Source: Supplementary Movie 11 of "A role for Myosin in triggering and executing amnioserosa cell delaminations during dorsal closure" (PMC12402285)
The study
The authors film living Drosophila embryos during dorsal closure, when the lateral epidermis moves over the amnioserosa, an extra-embryonic tissue. They alter Myosin activity in the whole amnioserosa or in groups of its cells and follow which cells leave the tissue (delaminate).

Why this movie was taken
It belongs to the set using prd-GAL4, which is active in alternate segments of the epidermis and in the amnioserosa. ECad:GFP (green) marks cell junctions; NLS:mCherry (red) marks nuclei of prd-expressing cells. The genotype is unsure: because the list includes a Movie 1B, this file may be the paper's Movie 10 (control, mCherry only) or Movie 11 (red cells also express MbsN300, used to lower Myosin activity). Single panel, dorsal side, confocal projections. Printed clock -40 to 196 min, about 2 min per frame; 0 min is when the two posterior spiracles first meet at the dorsal side. Scale bar 10 µm.

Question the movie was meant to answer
How do red and non-red amnioserosa cells compare in apical size and in how often they delaminate during closure?

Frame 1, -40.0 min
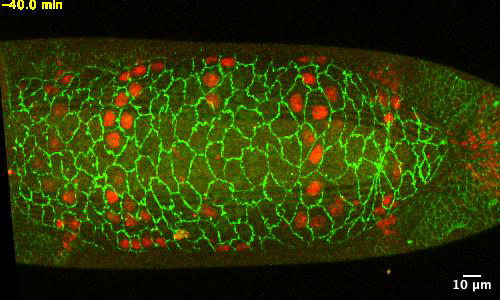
The amnioserosa, a single sheet of large, flat cells, still covers most of the embryo's dorsal surface, with the smaller-celled epidermis at its flanks and end. From other work, closure combines Myosin-driven pulsing and shrinkage of amnioserosa apices, tension from an actin cable at the epidermal edge, and zippering where the two epidermal sheets meet at the ends. A minority of amnioserosa cells delaminate early, constricting apically and dropping below the sheet while their neighbours close over them.

Here prd-GAL4 makes the tissue a mosaic. NLS:mCherry marks bands of large amnioserosa nuclei running across the tissue, separated by unmarked cells that serve as internal comparison. Nuclear brightness varies, so GAL4 output probably does too. If the marked cells also carry MbsN300, which activates myosin phosphatase, their contractility should be reduced; this frame cannot settle the genotype.

The tissue is before or very early in closure: it is broad, and ECad:GFP outlines mostly wide apices with many wavy junctions, suggesting that those contacts are not taut. Marked and unmarked cells show no obvious difference in apical size. Near the tapered, probably posterior end, junctions converge on a bright E-cadherin focus, possibly around a constricting or delaminating cell; later frames must test that.

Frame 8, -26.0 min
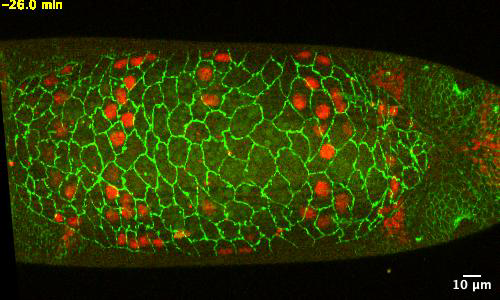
The amnioserosa is still pulsing more than closing. Individual apices widen and narrow out of step, but the sheet has not narrowed between its flanks. In the anterior band, a small apex visible at -40 min closes by -38 to -36 min into an E-cadherin-rich star whose spokes stretch the neighbours until about -32 min, then thin toward an ordinary vertex. That fits a cell finishing delamination as its neighbours seal over it. A faintly marked nucleus lies beside the star, but in its own open apex, so the lost cell was probably unmarked. The posterior E-cadherin focus opened into ordinary junctions by -36 min; it could be another such event or a strong pulse that released.

The posterior tip of the amnioserosa has retreated anteriorly as the tail epidermis advances. Paired E-cadherin-rich spots have appeared in that epidermis, probably the posterior spiracles moving dorsally, which fits a clock still before their meeting.

Many junctions look straighter, hinting at rising tension. Marked apices remain broadly similar to unmarked ones. One marked nucleus in the posterior band is smaller, dimmer and lies beneath a junction, but wide apices border it, so it is only a weak delamination candidate.

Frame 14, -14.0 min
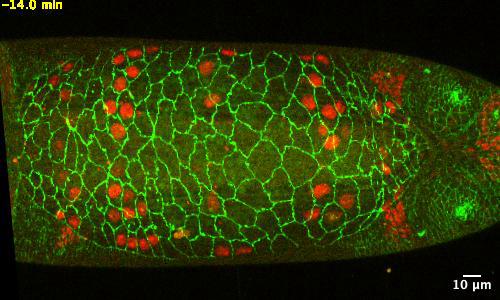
An unmarked amnioserosa cell is now delaminating while the sheet as a whole stays about as wide. Between the two marked bands, its narrow apex shrinks to a sliver by -22 min and closes by -18 min into a rosette that persists to -14 min, with neighbours drawn toward it like spokes. The apex can be followed until it vanishes and no marked nucleus lies there, so this is a clearer loss than the earlier foci.

In the posterior band, several marked nuclei crowd closer together. The small, dim nucleus described earlier has not left. Its bright neighbour has E-cadherin junctions crossing over its nucleus from about -24 min, but the apex it occupies stays open at well over 100 µm². The nucleus is therefore sliding beneath a boundary, and its cell has not yet constricted. The crowding could be active contraction or compression by neighbours, so it does not settle the genotype.

The presumed spiracles have become compact E-cadherin-rich clusters and moved closer together, as expected for tail epidermis advancing toward the midline.

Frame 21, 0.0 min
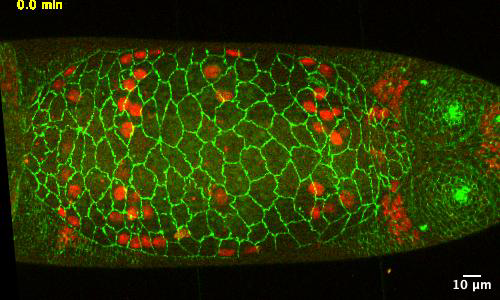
The embryo is now closing in from its ends rather than its sides. The amnioserosa keeps its width, but its posterior tip withdraws anteriorly while its anterior edge and marked band shift posteriorly, so the sheet shortens. Behind it, the spiracle primordia approach steadily, with their E-cadherin-rich cores going from roughly 63 to 46 µm apart. The concentrically arranged epidermis around them now abuts at the midline, probably the "meeting" that defines 0 min, since the cores remain well separated.

In the posterior band, a marked cell now constricts. The apex that held the bright nucleus shrinks from roughly 140 µm² to around 50 µm² and narrows to a slit, while the nucleus slides beneath the neighbouring cell. Its probable fate is delamination, although a deep pulse could still release. The unmarked rosette between the bands keeps its spokes to 0 min and only thins; the lost apex does not reopen, which favours resealing over a relaxing contraction.

Near the posterior tip, two marked nuclei among narrow apices draw together and dim from about -6 min without a clear rosette. Both are still present, so crowding or a shift in depth explains this at least as well as loss. No difference between the populations is established.

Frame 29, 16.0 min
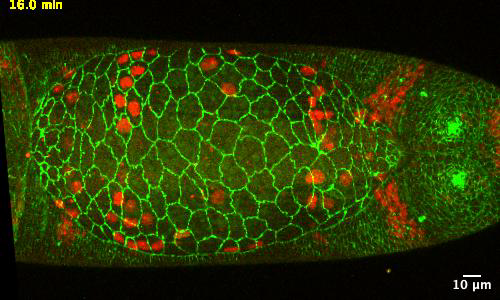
The posterior end is now closing faster, while a marked cell in the posterior band loses its apex. The slit left at 0 min is about 30 µm² at 2 min and closes by 6 min into an E-cadherin-rich rosette, which persists to 16 min with neighbours stretched toward it like spokes. Its nucleus, displaced beneath the neighbouring cell, elongates, then lies near the hub, smaller and dimmer, inside an outline that also holds that neighbour's own faint nucleus. Two nuclei under one apex fit a marked cell that has delaminated and sunk below the sheet. The assignment rests on following the nucleus from the shrinking apex, so a mix-up with an unmarked neighbour is less likely but not excluded.

The spiracle cores approach from about 46 to 29 µm, and the amnioserosa tip retreats anteriorly by several µm. The flanking prd epidermal stripes elongate and the posterior margin tapers, consistent with zippering, while the mid-sheet keeps its width.

The two dim marked nuclei near the tip separate again by 4–6 min and move anteriorly with it, which argues against their loss.

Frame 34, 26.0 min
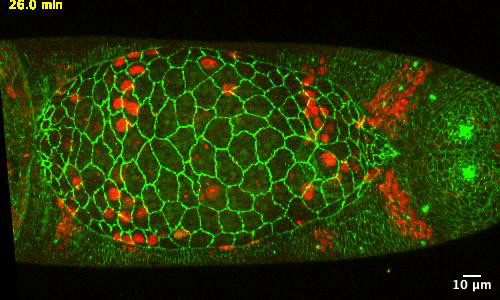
The posterior end is now becoming a zippering corner: the amnioserosa's tail tapers into a sharp wedge of small, E-cadherin-dense apices with a fixed tip, so the epidermal flanks are narrowing it rather than pushing it back. The spiracle cores approach more slowly, from about 29 to 23 µm apart. The mid-sheet is only slightly narrower, so its closure has barely begun.

In the posterior marked band, the rosette persists until about 24 min, then loosens. The displaced marked nucleus flattens, then rounds up smaller by 26 min, still sharing one neighbour's outline with that neighbour's own faint nucleus. No separate apex reappears for it, which supports delamination of this marked cell.

The cells around it are rearranging: the large marked nucleus below shifts about 10 µm toward the hub, while two marked nuclei posterior to it become smaller and dimmer, with E-cadherin junctions now crossing close by. Those cells may be losing apical area, although compression in the tapering tail or nuclei sliding beneath junctions could look the same. Many central unmarked cells stay wide, but position confounds the comparison.

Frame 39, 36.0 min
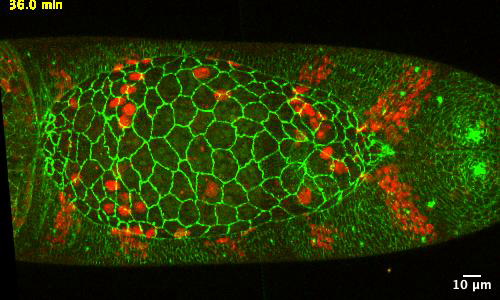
The flanks have now joined in closure. The mid-sheet narrows from roughly 110 to 100 µm, while prd epidermal stripes spread dorsally on both sides as the lateral epidermis advances. The amnioserosa's E-cadherin outlines remain mostly smooth, so its apices are probably contracting rather than being passively crumpled. Epidermal pulling probably contributes too, and the movie does not separate these forces. The spiracle cores come only a little nearer, from about 23 to 20 µm.

The posterior-band rosette tightens again by 28–30 min, then opens by 36 min. The compact nucleus of the marked cell that lost its apex stays beneath its neighbour throughout, so this second tightening probably reflects surrounding cells, one of them faintly marked, pulsing against the resealed junctions. One marked nucleus behind it that I described as shrinking is larger and brighter again by 34–36 min, so that change probably reflected depth or pulsing.

In the mid-sheet, a marked nucleus lies persistently beneath a pair of close junctional vertices. This could mean a very small apex, but wide apices border it and nuclei here slide beneath boundaries, so it is a weak delamination candidate.

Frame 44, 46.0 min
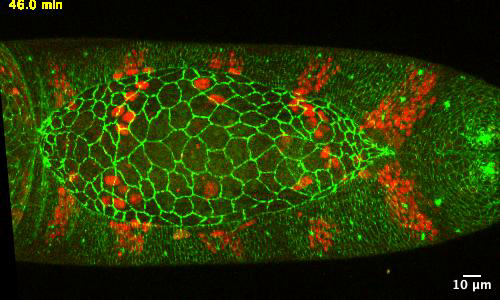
Closure now runs on all fronts. The epidermal flanks advance steadily and the mid-sheet narrows from roughly 100 to 90 µm. The anterior margin, blunt at 36 min, draws into an E-cadherin-dense corner from about 40 min, probably the start of anterior zippering. The tip of the posterior wedge stays fixed, and the spiracle cores move only slightly closer.

Near the centre of the sheet, a narrow, wedge-shaped unmarked apex starts to shrink, from roughly 85 µm² at 42 min to 70 µm² at 46 min, while its neighbours stay wide. It may be an unmarked cell beginning to delaminate, though a pulse would look similar so far.

The mid-sheet marked candidate no longer looks like one: its nucleus slips from beneath the vertices and by 46 min lies mostly under an adjacent open apex. In the posterior band, the large marked nucleus near the flank shrinks, partly recovers, then narrows again beneath crossing junctions, suggesting pulsed apical constriction or a nucleus moving under a boundary.

Several anterior-band marked cells now sit among narrower apices than the central unmarked cells. Those marked cells lie near the flanks, so position could explain this.

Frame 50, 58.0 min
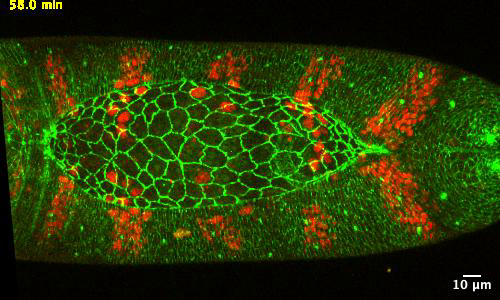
Closure has accelerated: the mid-sheet narrows from roughly 90 to 71 µm, faster than over the previous interval. The far tip of the posterior wedge stays fixed while the point where the flanks meet moves about 7 µm anteriorly, so the wedge collapses into a thin E-cadherin-dense seam. Opposing prd stripes draw together beside it, as expected if zippering joins matching segments. The anterior corner hardly moves.

Central unmarked apices are shrinking too, with mostly smooth outlines, so contraction is no longer confined to the margins. Among them, the wedge-shaped apex goes from roughly 60 µm² at 48 min to a slit at 52 min and is closed by about 56 min. Its neighbours meet along a new straight junction that ends in a multicellular vertex. This is probably an unmarked cell delaminating, since the apex can be followed to closure and no marked nucleus lies at it.

In the posterior band, the large marked nucleus near the lower flank shifts several µm posteriorly and becomes smaller beneath bright converging junctions. Its cell may be constricting, but the nucleus also slides under a boundary and the cell remains. The dim nucleus by the old rosette also persists, though small and uneven. The populations still show no clear difference independent of position.

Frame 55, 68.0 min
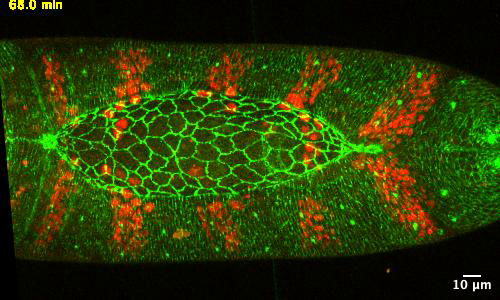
Closure continues at close to its previous pace: the mid-sheet narrows from roughly 71 to 59 µm, with apices still mostly smooth-outlined and shrinking. The anterior edge gathers from a blunt margin into a compact E-cadherin-rich point by about 66 min, so both ends now have zippering corners. The posterior corner keeps advancing anteriorly, by roughly 6 µm, lengthening the seam behind it.

Along one flank, a large marked nucleus flattens parallel to the advancing edge from about 62 min. Its peripheral amnioserosa cell is probably being compressed or tucked under the epidermis. In the anterior band, another marked nucleus stays narrow beneath bright junctions, suggesting apical constriction or squeezing beneath a boundary.

The old rosette's dim nucleus breaks into faint pieces, favouring sinking and perhaps apoptosis, though overlying junctions could divide its image. The central unmarked vertex left where the wedge-shaped apex closed persists before loosening somewhat, and no apex reopens there. Marked cells crowd near the margins and corner, so position still confounds comparison with wide central unmarked cells.

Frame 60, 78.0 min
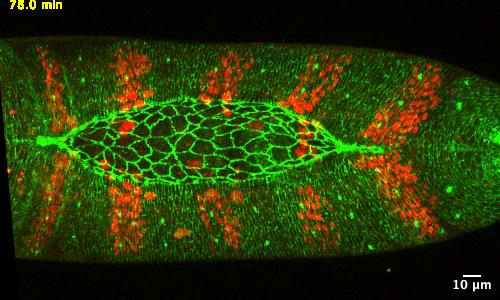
Zippering now drives both ends of closure while the flanks keep advancing. The mid-sheet narrows from roughly 59 to 47 µm. The compact anterior E-cadherin focus lengthens into a seam as that corner moves posteriorly by about 4–5 µm. The posterior corner advances by roughly 8 µm, so the amnioserosa shortens as well as narrows. Its junctions stay mostly smooth, consistent with continuing apical contraction.

In the anterior band, the narrow marked nucleus beneath bright junctions is no longer distinct from about 74 min, just as the larger marked nucleus beside it broadens toward its position. The two nuclei probably overlap, so this is weak evidence for delamination. Along the flanks, marked nuclei are overtaken by the epidermal edge, and several near the posterior corner disappear or merge, probably by tucking under or late delamination.

The central unmarked vertex persists, as a stable rosette left by the earlier cell loss would. Marked nuclei are disappearing mainly where closure consumes the tissue edge.

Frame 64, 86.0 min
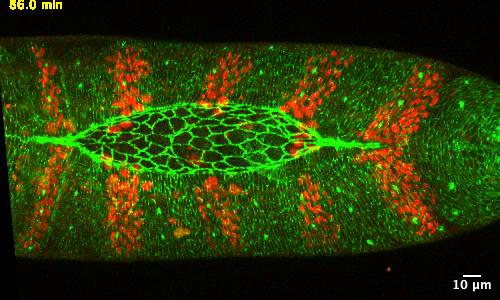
Zippering now shortens the amnioserosa from both ends. The posterior corner advances by about 10 µm while the far end of its E-cadherin-rich seam stays nearly still, so new epidermal contact is being added, not just dragged forward. The anterior corner advances by roughly 7 µm, mostly after 82 min, and its bright focus draws out into a thinner seam. Flank advance continues, narrowing the mid-sheet from roughly 47 to 39 µm.

In the anterior band, the large marked nucleus flattens from 82 min and by 84 min appears as two elongated bodies with a junction between them. The second body is probably the neighbour's nucleus that had become indistinct, which argues against its delamination. At the posterior corner, the remaining marked cells become thin and elongated along the body axis, probably squeezed by the converging flanks before internalization.

The central unmarked rosette stretches into a short junction by 84 min, and a small unmarked apex beside it is now closing. Marked cells are compressed mostly where the margins close, so the comparison remains confounded by position.

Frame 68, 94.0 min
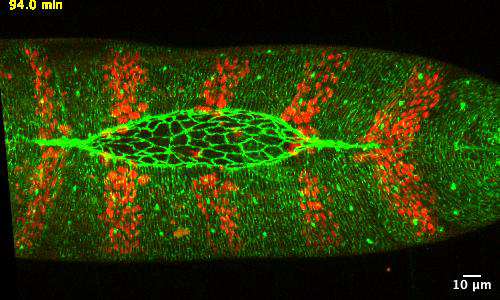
Zippering now runs at a similar pace at both ends. The anterior corner advances posteriorly by roughly 8 µm, passing an epidermal prd stripe that barely shifts, so the sheets are forming new contact rather than sliding as a block. The posterior corner advances by a similar distance, and flank advance narrows the mid-sheet from roughly 39 to 33 µm.

Beside the older central rosette, the small unmarked apex closes by about 88–90 min into a bright E-cadherin hub, which persists to 94 min with neighbours' junctions radiating from it. An unmarked cell is probably delaminating there: its apex can be followed to closure and no marked nucleus lies at the hub, although a contraction that later relaxes remains possible.

The two flattened marked nuclei of the anterior band thin further and now overlap the E-cadherin-rich margin, favouring tucking beneath the epidermis over individual delamination. Marked nuclei at the posterior corner flatten against the closing margins. A mid-sheet marked nucleus persists, so marked cells farther from the margins have not all been lost.

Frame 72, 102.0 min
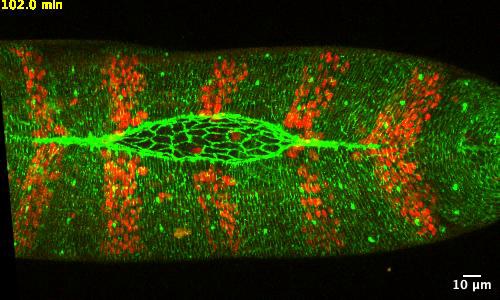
Anterior zippering now leads closure. That corner moves posteriorly by about 12 µm to reach the next epidermal prd stripe, bringing its left and right halves together across the midline, a sign of segment matching. The posterior corner advances about 7 µm, and the mid-sheet narrows from roughly 33 to 27 µm while apices stay mostly smooth-edged.

The unmarked hub that formed before 94 min loses its spokes and becomes a simpler linear junction by 100–102 min. Neighbours may have resealed after a delamination, but a released contraction is not excluded.

The anterior band's flattened nuclei vanish into the corner, and a marked nucleus at the posterior corner is left outside the retreating edge, supporting tucking under the epidermis. Two mid-sheet marked cells persist; one nucleus looks rounder in an open apex, so marking does not commit a cell to early loss.

An isolated mCherry body beneath the flank moves about 13 µm toward the midline, possibly a macrophage carrying engulfed material.

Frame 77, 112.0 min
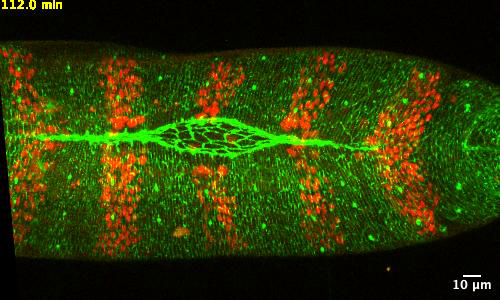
Anterior zippering now surges, turning the amnioserosa from a long spindle into a short one. The anterior corner advances posteriorly by more than 20 µm, mostly after 106 min, while the prd stripe it leaves behind hardly moves, so new seam is forming. That seam is thick with E-cadherin, probably because the flanks trap very narrow amnioserosa cells between them before these are internalized. The posterior corner advances only about 10 µm, and the mid-sheet narrows from roughly 27 to 21 µm. Apices near the corners elongate along the body axis, consistent with squeezing by the converging flanks, though active contraction may contribute.

Both mid-sheet marked cells persist, but their fates diverge by position. The nucleus nearer the flank flattens against the advancing margin and dims, suggesting impending tucking; the other stays in a visible apex, smaller and fainter than before. Unmarked apices shrink too, so no specific effect of marking emerges.

The mobile mCherry body travels on about 10 µm anteriorly and is lost at the edge of a prd stripe by 112 min. Such independent movement fits a macrophage, but its identity is unproven.

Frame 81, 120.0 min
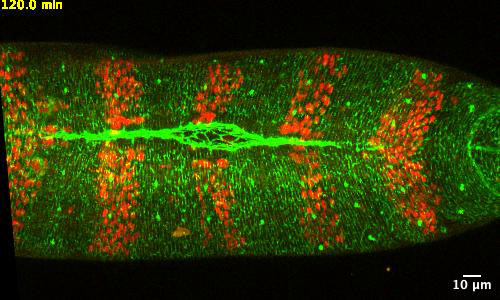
The amnioserosa is now collapsing from every side. Both zippering corners advance by roughly 10 µm, the posterior one perhaps slightly less, while the remaining sheet narrows from roughly 21 to 15 µm. The anterior corner hardly moves until 114 min and then advances, as unmarked apices there collapse into dense strands of E-cadherin along the body axis. Convergence of the flanks and active apical contraction probably both contribute, but crowding now hides individual delaminations.

The older posterior seam thins and breaks up over the same period. This suggests that trapped amnioserosa cells have been internalized and the joined epidermis is remodelling its contacts. The last prd stripe's two halves approach across the opening but have not met.

The marked nucleus at the flank merges with the margin by 116 min, supporting tucking. The other, which I described as smaller and fainter, is larger and clearer at 114–116 min, then flattens by 120 min; its earlier change was probably pulsing or depth. This marked cell therefore remains among the last in the sheet.

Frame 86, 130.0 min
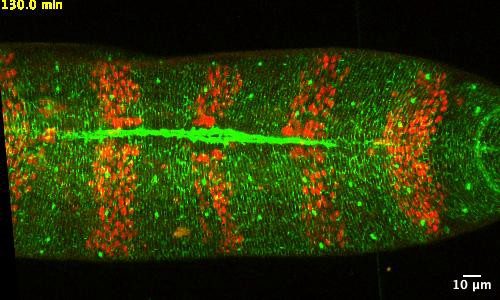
The opening is now closing: the two zippering corners meet and the last open amnioserosa apices disappear into an almost continuous E-cadherin seam. It collapses mainly along its length, from roughly 50 µm at 120 min to about 30 µm at 126 min, and only narrow slits remain between the strands at 130 min. The flanks converge too, but their junctional belts still lie apart, and the halves of the last prd stripe remain about 20 µm apart. The epidermal sheets have therefore come together around compressed amnioserosa cells but probably have not fully fused at this level.

The last marked nucleus stays within an open apex until about 124 min, fades by 126 min and is then lost among the strands. Its unmarked neighbours disappear over the same few minutes, which fits collective internalization rather than individual delamination and shows no specific effect of marking.

The oldest anterior end of the seam thins, as the posterior end did earlier, probably as its trapped cells sink and epidermal contacts mature.

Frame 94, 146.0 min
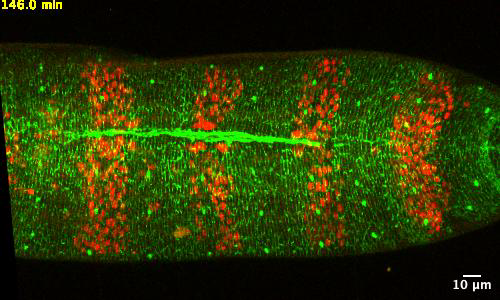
The embryo has moved from closing the opening to finishing the seam: the last slits between amnioserosa strands close by about 136 min, and the opposing epidermal sheets keep drawing together over the remnants. The two halves of the last prd stripe go from about 20 to 12 µm apart, while the nuclei of the flanking stripes now reach the midline. The E-cadherin-dense seam shortens at both ends, by roughly 10 µm posteriorly and somewhat less anteriorly, where it also frays into thin strands. It therefore persists longest near the last stripe to close, as expected if trapped amnioserosa junctions are cleared in roughly the order the flanks met. Sinking of these cells below the imaged layers and junction disassembly would look alike.

In the anterior stripe, the tightly packed row of marked nuclei along the margin loosens, probably as dorsal-most epidermal cells relax and rearrange after contact.

No open amnioserosa apices remain, so apical sizes and individual delaminations can no longer be compared.

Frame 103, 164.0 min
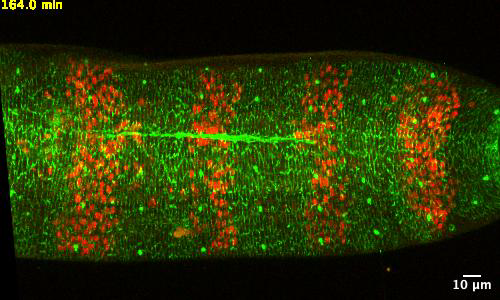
The last prd-marked epidermal segment is now joining across the dorsal midline as the remains of closure are cleared. The gap between its two halves shrinks from about 12 µm until their nuclei sit directly against the seam on either side by about 160–164 min. The seam thins from a multi-stranded cable to little more than a line, and the faint strands behind it disappear, as expected if the last trapped amnioserosa cells are sinking away or losing their junctions. It now shortens mainly at its anterior end, by roughly 20 µm, while its posterior end retreats only a few.

In the anterior stripe, the flanks shift several µm anteriorly, but marked midline cells beside the seam lag behind. In the next-to-posterior stripe, midline cells sit slightly anterior to their row. Midline cells therefore lean toward the last-closed region, perhaps because the seam is still under tension and holds them. The anterior shift itself may reflect head involution, which from other work overlaps with late closure.

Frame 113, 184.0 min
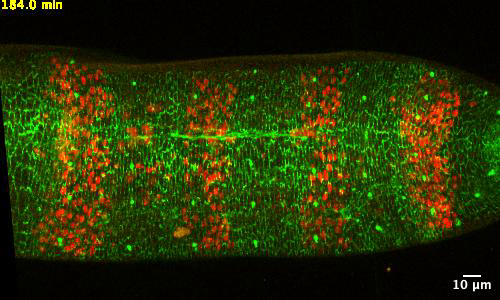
The embryo is now dismantling its closure seam while the epidermis keeps shifting around it. The E-cadherin line thins, especially along the anterior half, and by 170-178 min a clear gap splits it into a short anterior fragment and a main seam of roughly 80 µm. Its posterior end hardly moves. Midline cells are probably exchanging specialised closure contacts for ordinary epidermal junctions, while the last trapped amnioserosa remnants sink or lose theirs. In the last stripe to close, marked nuclei beside the seam become less tightly packed.

The anterior stripe moves another 8 µm or so anteriorly, leaving behind a small group of marked midline cells that drifts several µm posteriorly. These cells do not recoil when the gap opens, weakening my idea that seam tension alone holds them; attachment to neighbours or a deeper position could explain it.

Scattered, mobile marked bodies appear between the two anterior stripes, possibly macrophages carrying amnioserosa debris, but their identity is unproven.

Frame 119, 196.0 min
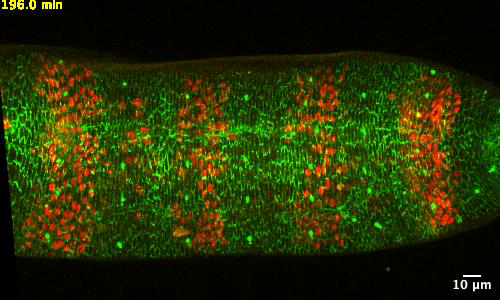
The epidermis is completing the switch from a closure seam to an ordinary sheet. The E-cadherin line weakens steadily through the interval until only faint, broken strands remain at 196 min, and the short anterior fragment fades with it. Such a gradual loss fits junction disassembly and sinking of the last amnioserosa remnants, which look alike here.

The anterior prd stripe moves another 6 µm or so anteriorly and the middle stripes follow by a few, while the posterior stripe barely moves. The epidermis is therefore stretching or shifting in a gradient, possibly from head involution. The small marked midline group between the anterior stripes stays nearly in place, and midline cells in the middle stripes remain offset even as the seam fades, further weakening seam tension as what holds them. Marked bodies nearby change position and become fewer, still fitting macrophages.

Overall, marked and unmarked amnioserosa cells never differed clearly beyond position, and both populations lost cells. That is what a mosaic marked with mCherry alone should do, so the embryo is more likely the control than one whose marked cells carry MbsN300.

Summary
Dorsal closure combines a shrinking amnioserosa with an advancing lateral epidermis that zippers at both ends. From -40 to about 0 min, amnioserosa apices fluctuate out of step and junctions become straighter, but the sheet stays about as wide; tail epidermis advances. By 26 min the posterior end is a zippering corner. The flanks then advance: the mid-sheet narrows from roughly 110 µm (26 min) to 47 µm (78 min) and 15 µm (120 min), while apices shrink with mostly smooth outlines. This suggests active contraction, known from other work to be Myosin-driven (PMC9148979), though epidermal pulling is not separated from it. A few single cells close their apices and leave earlier. The anterior corner zippers from about 68 min. Marked peripheral cells are overtaken by the epidermis, and the last open apices disappear by 126–136 min, probably through collective internalization. The last prd stripe's halves reach the seam by 160–164 min. The E-cadherin seam then thins gradually and fragments, leaving faint strands in a nearly continuous epidermis at 196 min.

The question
Apical size does not differ clearly. Approximate median areas of marked and unmarked apices are 124 and 114 µm² at 0 min, 98 and 85 at 26 min, 95 and 102 at 46 min and 79 and 70 at 68 min; splitting cells by distance from the margin at 0–46 min shows no consistent difference, though few marked cells lie centrally. Both populations delaminate. Unmarked apices can be followed to closure at about -28 to -18, 42–56 and 84–90 min, with another probable one at -40 to -36 min; one marked apex closes between about -14 and 6 min, its nucleus left beneath a neighbour. With roughly 27 marked and 120 unmarked apices counted at 0 min, one loss against three or four gives no evidence of a different frequency. Most late marked losses look like tucking under the epidermis.

The embryo is probably the control (Movie 10). The files run one number ahead of the movies because the cropped Movie 1B takes the second place. In the next file, which should be Movie 11 (MbsN300), marked apices are larger (about 188 against 79 µm² at 102 min) and the opening persists at 204 min, whereas here it closes by about 130 min. That rests on one embryo each.

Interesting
1. Marked midline cells sit offset from their stripes, and one small group remains between the anterior stripes at 196 min. They may be dorsal-most epidermal cells changing neighbours, like the segment-crossing "mixer" cells described in other work (PMC2882433), or deeper cells. Confidence in the offset is high, in its cause low. Lineage tracing with compartment markers and z-stacks could test this.

2. The seam clears earliest where the flanks met first and persists near the last-closing stripe, suggesting that junction maturation is timed from local contact. Confidence is moderate, because sinking looks similar. Separate amnioserosa and epidermal membrane markers would distinguish them.

3. The two corners advance at different, changing rates: the posterior leads modestly at 68–86 min, and the anterior surges more than 20 µm at 102–112 min against about 10 µm posteriorly. Stripe matching or falling local resistance could pace this. Confidence in the surge is moderate, in the mechanism low. Replicate tracking, laser cuts and filopodia imaging could test it.

